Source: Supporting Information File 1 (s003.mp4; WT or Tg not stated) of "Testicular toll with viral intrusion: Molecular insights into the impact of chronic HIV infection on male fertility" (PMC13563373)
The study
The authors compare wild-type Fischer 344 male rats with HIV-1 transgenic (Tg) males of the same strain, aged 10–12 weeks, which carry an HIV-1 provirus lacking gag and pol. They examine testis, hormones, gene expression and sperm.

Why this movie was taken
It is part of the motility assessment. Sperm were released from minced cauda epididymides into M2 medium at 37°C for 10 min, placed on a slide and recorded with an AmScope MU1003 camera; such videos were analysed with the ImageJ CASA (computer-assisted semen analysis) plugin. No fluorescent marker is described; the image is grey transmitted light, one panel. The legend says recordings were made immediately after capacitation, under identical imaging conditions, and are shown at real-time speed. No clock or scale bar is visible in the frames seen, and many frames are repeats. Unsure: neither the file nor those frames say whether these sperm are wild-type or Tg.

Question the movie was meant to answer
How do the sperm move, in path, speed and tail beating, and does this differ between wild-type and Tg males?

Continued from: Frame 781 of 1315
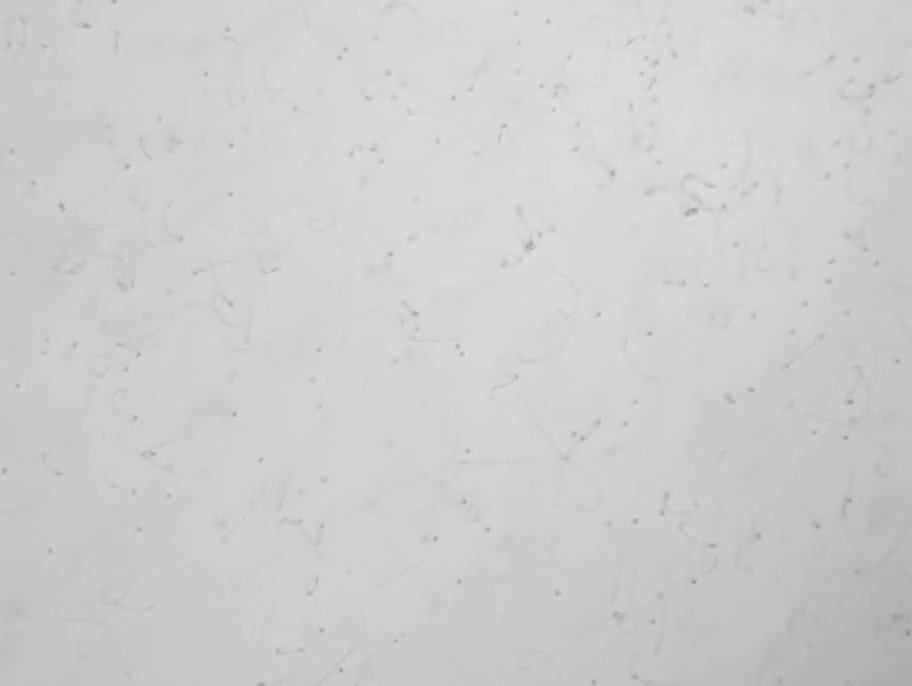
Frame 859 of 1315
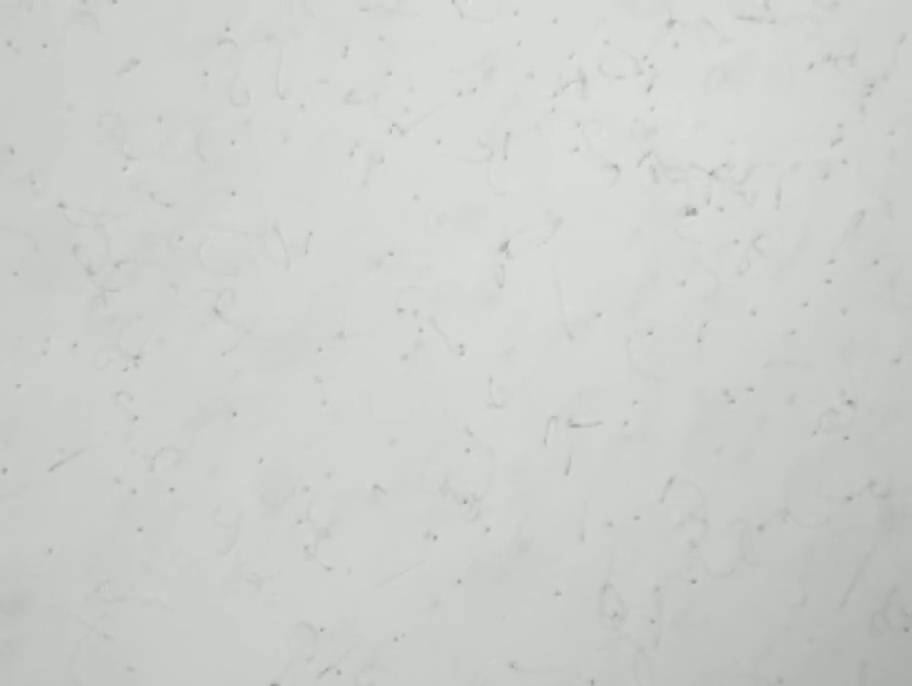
The sperm still bend through large, reversible arcs that buy almost no distance. Between the compact sperm left of the dark body and the wide arc, the long faint flagellum, once the upper sperm of the central pair, tightens from an open curve into a hook, holds it for several views, then opens and ends nearly straight in much the same area. Dynein drive has therefore not locked; a calcium-biased pause or a held end could explain the hold, though tilting through depth may exaggerate it.

The compact sperm itself shifts only slightly left as its figure separates into a dark knot, faint arms and a short hook below that narrows to a rod, so several cells probably share that spot. Above it, an upright sperm keeps its upper end in place while its trailing tail sweeps, as a head-held cell should.

At the dark body, the looped arms lengthen, then gather into a branched group just above, apparently clear of it. Those sperm may have been holding one another or the glass, so my view of the dark body as their anchor weakens. The wide arc keeps its shape; genotype remains unknown.

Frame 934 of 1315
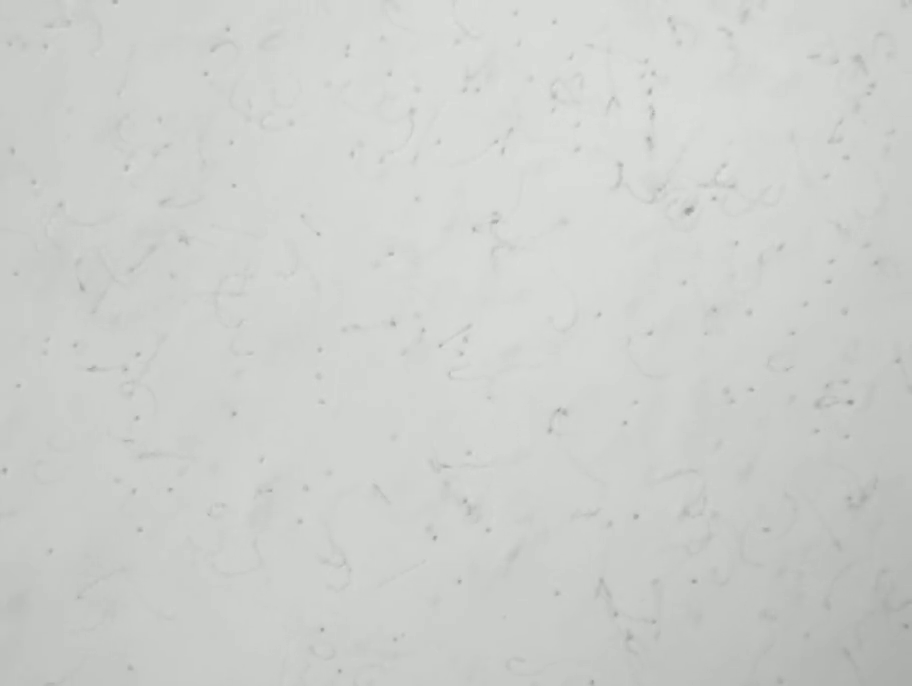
The sperm keep repeating large bends at fixed sites, which points to held cells with working motors. The long faint flagellum left of the wide arc, which had opened nearly straight, first stays so, then sweeps into a broad curve and ends as a hook again in much the same place. A second cycle of bending makes a failing axoneme unlikely there. Right of the wide arc, a short rod folds into a small knot, then opens into an oblique shaft with a long curved tail that holds for several views before fading, probably by leaving focus. That hold could be another calcium- or ATP-gated pause.

At the dark body, the branched group breaks up and regathers beside it while a faint flagellum loops around it, so I dismissed it too readily as an anchor. Lower down, the inverted U tightens into a compact arch, while the bar beside it lengthens into a thin straight line and then fades. The compact group left of the dark body reshapes without dispersing. The wide arc keeps its curve, and genotype remains unknown.

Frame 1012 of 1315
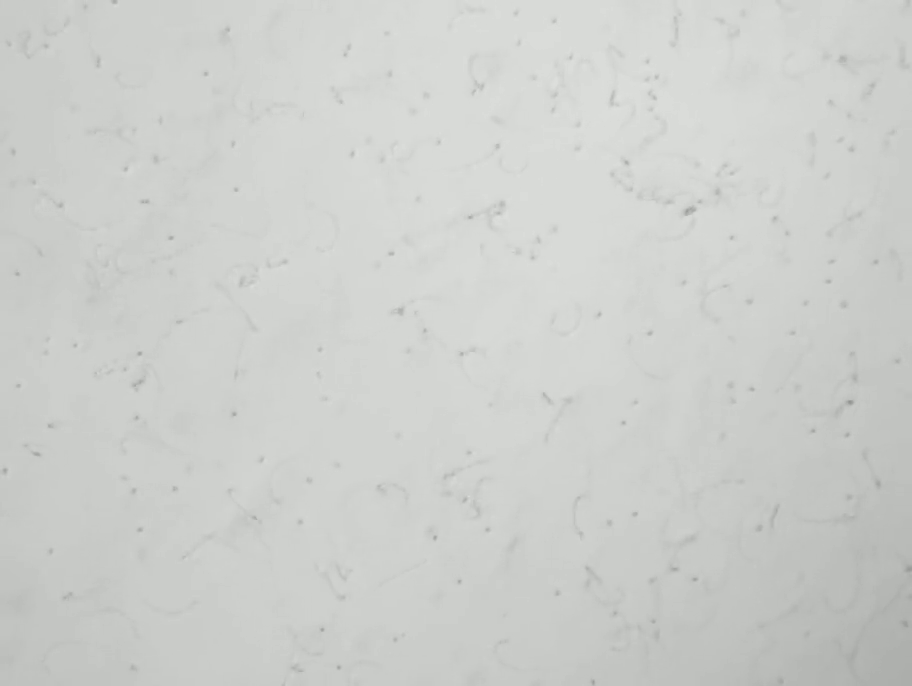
The sperm switch between holding a bend and releasing it while their anchors stay put, so control of the beat, rather than loss of the motor, probably explains many of the pauses. Right of the wide arc, the sperm I thought was leaving focus is a compact knot early on, then extends into an upright shaft and bends into a sickle that persists, all at nearly one site. Left of the arc, the long faint flagellum tightens from a hook into an almost closed ring. Lower down, the compact arch holds through the first views, then opens into an oblique shaft joined to a short bar. Its dynein sliding was therefore paused or balanced, not lost; shifting calcium or ATP could gate this, though tugging by a neighbour is possible.

At the dark body, one flagellum unwinds from a loop, trails below, and curls again, while the arms above keep rearranging, strengthening the case for an anchor. The compact group to its left partly separates: a shaft stays, and another piece shifts a short way aside, suggesting looser attachment. The wide arc keeps its curve, and genotype is unknown.

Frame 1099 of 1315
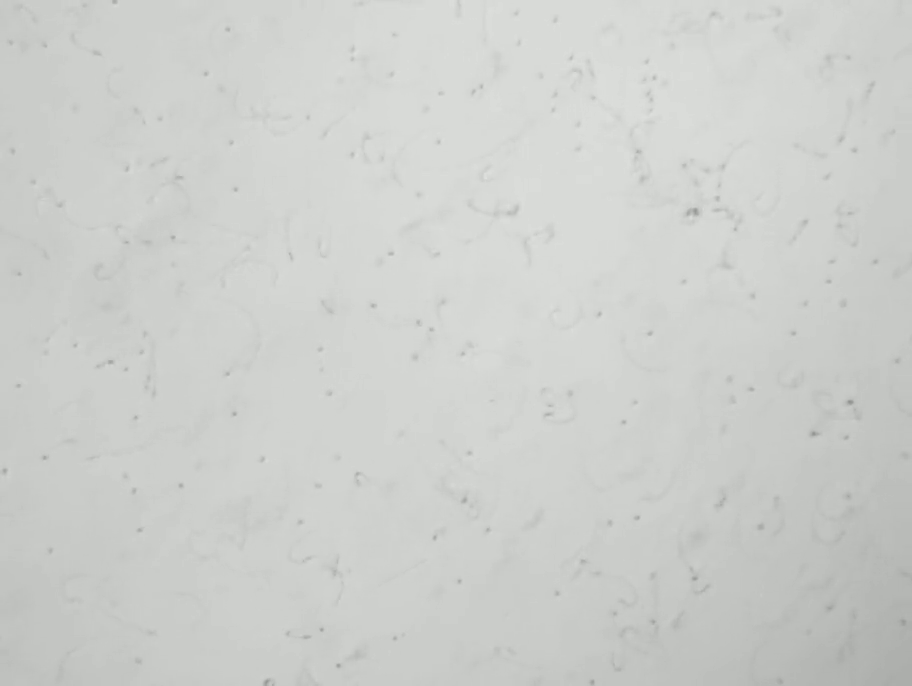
The sperm below the wide arc runs its bend the other way, so the release I described last time was one phase of a reversible cycle. Its oblique shaft curves early, then tightens steadily through a U into a compact, almost closed figure beside the same short bar, with hardly any travel. Such one-directional tightening suggests dynein sliding biased to one side, perhaps by calcium, in a cell held at one end; a partner pulling on it is also possible. The long faint flagellum left of the wide arc holds its ring, narrows it, then loosens it to a hook in place, so slow bending is not confined to one cell.

The group left of the dark body now stays divided between two sites, joined briefly by a faint strand, and each reshapes independently; separation was real, but travel short. At the dark body, a side loop gives way to an upright strand while the other arms splay, still around the same anchor. The sickle-shaped sperm winds into a tight spiral, springs open into a straight oblique shaft across a neighbour, and then blurs, so its motors also reverse the bend; it may be leaving focus or swimming off. The wide arc keeps its curve; genotype stays unknown.

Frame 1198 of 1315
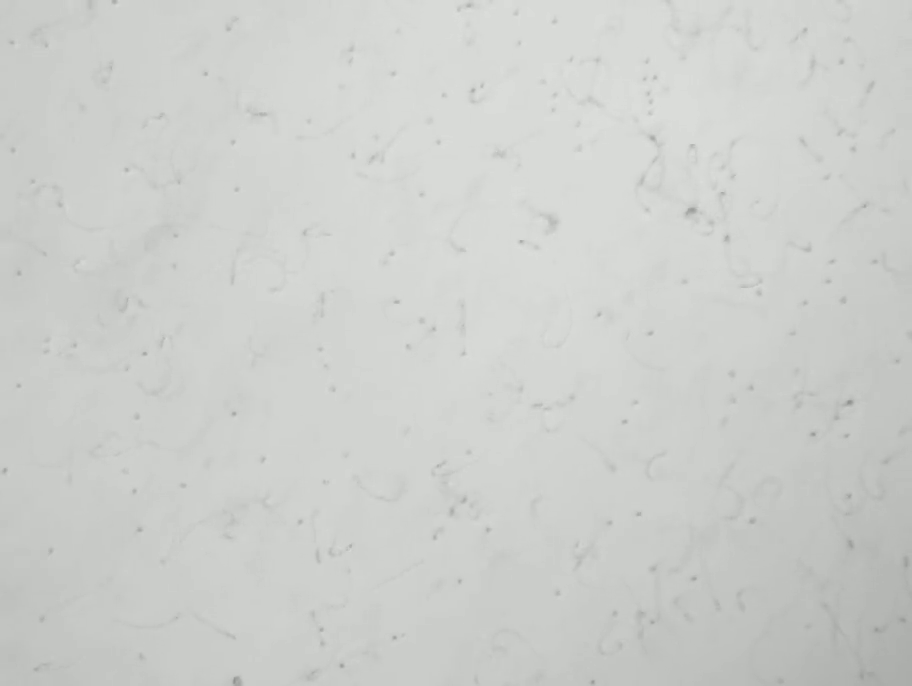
The sperm still bend strongly around held points, and one flagellum repeats a cycle I have described before. Left of the wide arc, the long faint flagellum, now C-shaped, opens quickly into a nearly straight line and holds it briefly. It then curls through a J into a narrow U in much the same area. Repeated opening and closing implies working dynein and usable ATP; a held head probably cancels the thrust, while calcium may bias the slower return bend.

At the dark body, a small loop forms beneath and persists, as other arms rearrange and a long tail extends downward, ending hooked. This could be an attached sperm unbending or one coming into focus. The flagella to its left gather into a darker, legged figure without leaving.

Below the wide arc, the compact figure flattens, then recurls before spreading again, so that tight bend was not a final locked state. The wide arc keeps its curve, and genotype is unknown.

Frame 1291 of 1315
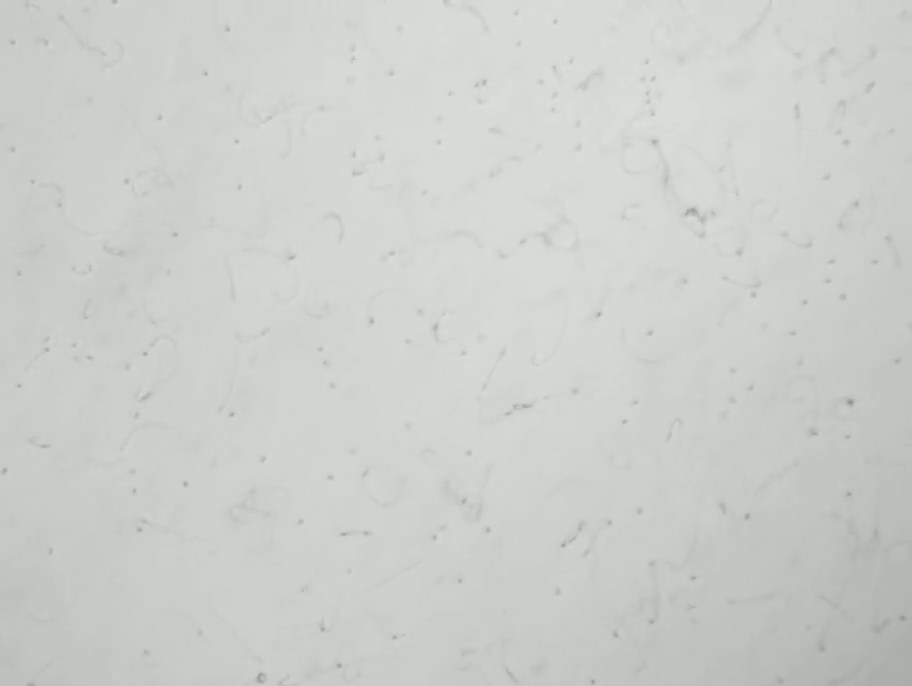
The sperm left of the wide arc repeats its cycle in order: its narrow U loosens, opens into a long, nearly straight line that persists briefly, then curls at one end into a J, all in much the same area. That makes regulated, reversible dynein sliding more convincing than a failing axoneme; a held head probably cancels the thrust, and calcium may bias the returning bend.

Above the dark body, a flagellum splays, hooks and closes into a ring around a persistent upper point, which suggests a second anchor, and a dark strand finally links the two sites. The group to the left turns from legs to a loop, a V and then a ring with a trailing tail, without leaving.

A round body at the lower edge shifts slowly while the sharp dots stay fixed, so loose bodies are still being carried by weak drift or nudged by nearby sperm. Such movement may contribute to small displacements, though not readily to repeated bending. The wide arc keeps its curve, and genotype is unknown.

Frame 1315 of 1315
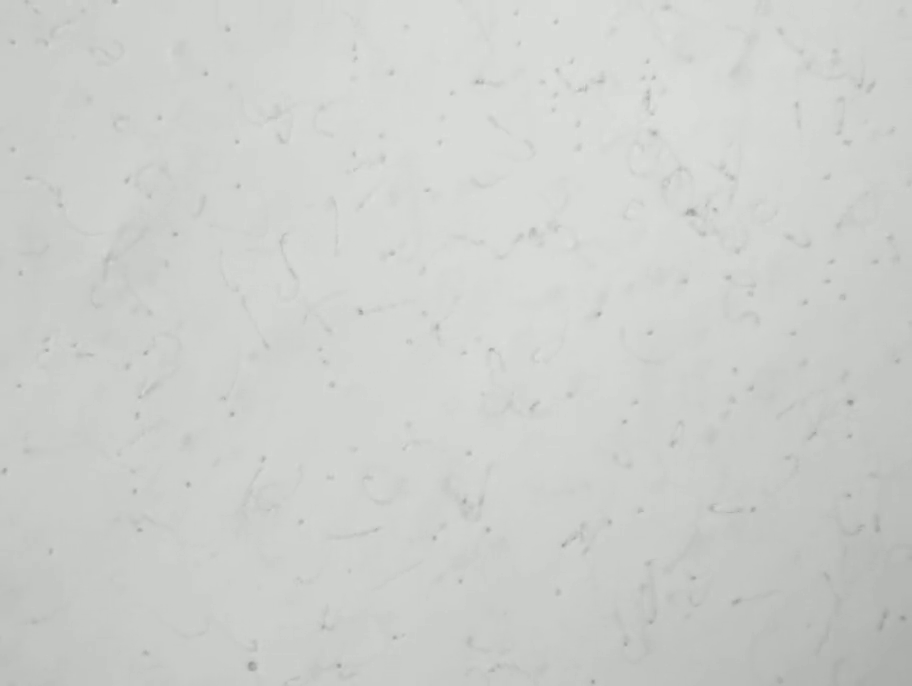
The sperm end the recording as they spent most of it, bending strongly at held points and gaining little distance. Above the dark body, the dark strand linking the two anchors slackens early into a ring that persists, while the upper point stays put; it was probably a flagellum spanning both sites. Left of the wide arc, the sperm keeps its J without completing another cycle. Farther left, a rod folds into an inverted U in place, and a hooked flagellum holds, then straightens late. The round body shifts slightly back, which cannot explain such opposite changes.

Overall, many cells have working dynein and usable ATP, with pauses perhaps gated by calcium, but adhesion probably cancels much thrust. CASA, which tracks heads, could therefore score beating sperm as slow or immotile. Brief incubation in M2, a low-bicarbonate medium, may also slow the beat and limit capacitation; mouse sperm beat about half as fast without added bicarbonate (PMC4354980). The wide arc never bent, yet it slid about two-thirds of a flagellum's visible length over the recording, whereas the bending sperm beside it was not carried along. That contrast fits a free, inactive tail next to an active but held cell. Without a matched recording, genotype and any HIV-1 effect remain undetermined.

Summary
Rat sperm swim when ATP-driven dynein slides the flagellar microtubules, bending a long tail stiffened by outer dense fibres. Bicarbonate, cAMP and calcium normally regulate that beat. No clock is visible, so times here are frame numbers.

By frame 112 most recognisable flagella had moved or reshaped. From about 187 to 1315, many bent around fixed points, at the dark body and in small groups that formed and broke up. Some paused and restarted (358–499, 499–583).

Widely spaced frames look unrelated, but closely spaced ones let some cells be followed. The upper sperm of the central pair can be traced in small steps through almost the whole recording, and becomes the flagellum left of the wide arc. It shifts by less than one visible tail length while bending and straightening repeatedly (straight near 478–568, 856–883, 1117–1144 and 1243–1270). Its reshaping in place is therefore real, although exchange of cells remains possible in the crowded groups. A weak drift carries loose dots by about a tenth of a tail length per 100 frames, while most sharp dots stay fixed. The wide arc never bends but slides with this drift by about two-thirds of a tail length. A nearly straight flagellum in the lower centre keeps both shape and place from 358 to 1315.

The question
Partly for movement; not at all for the genotype comparison. The sperm are a mixed population: many bend strongly, some advance briefly (around 430–499), many appear held at a point, and a few never bend. Tail bending is large and often reversible, including at apparently held sites (430, 781, 1198–1291). The bends of the followed cell take tens to hundreds of frames. At ordinary video rates that would be seconds, against roughly 4–9 beats per second in mouse sperm (PMC4354980), but the frame rate is not stated, so true beat frequency, speed and percent motility cannot be given. Genotype is not stated. The paper's companion recording is much denser, differently lit and contains drifting debris, and its description covers both genotypes without saying which it shows, so it is not a matched control. The authors' legend reports progressive swimming in wild-type and reduced progress with altered beating in Tg; the limited progress here would fit the second description, but adhesion could cause it too, so nothing here can be attributed to the HIV-1 provirus.

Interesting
1. Some flagella pause in a bend or straight, then restart (430–499, 499–583, 1012–1099). Calcium or ATP may gate dynein activity, or neighbours may be tugging. Confidence is high for the pauses in the followed cells and low for the cause. Test with high-speed tracking of single sperm, calcium imaging, and CatSper inhibition.

2. Sperm gather repeatedly at the dark body and at other fixed points, and a small cluster persists in the lower centre. The followed sperm stays at its site while the neighbouring arc is carried past, which supports holding rather than simple weakness. Adhesion could make beating sperm score as slow in CASA. Confidence is moderate. Test with non-stick, deeper chambers, comparing head tracking with flagellar tracing.

3. Two sperm never bend but behave differently: the arced one slides freely, so its axoneme is probably inactive, while the straight one is fixed in place and may be stuck, dead or both. Confidence is high that neither bends, moderate on the arc being free, and low on why. Test with viability dye, then demembranation and ATP reactivation at controlled calcium. If these classes differ between wild-type and Tg males, that would point to where motility fails.

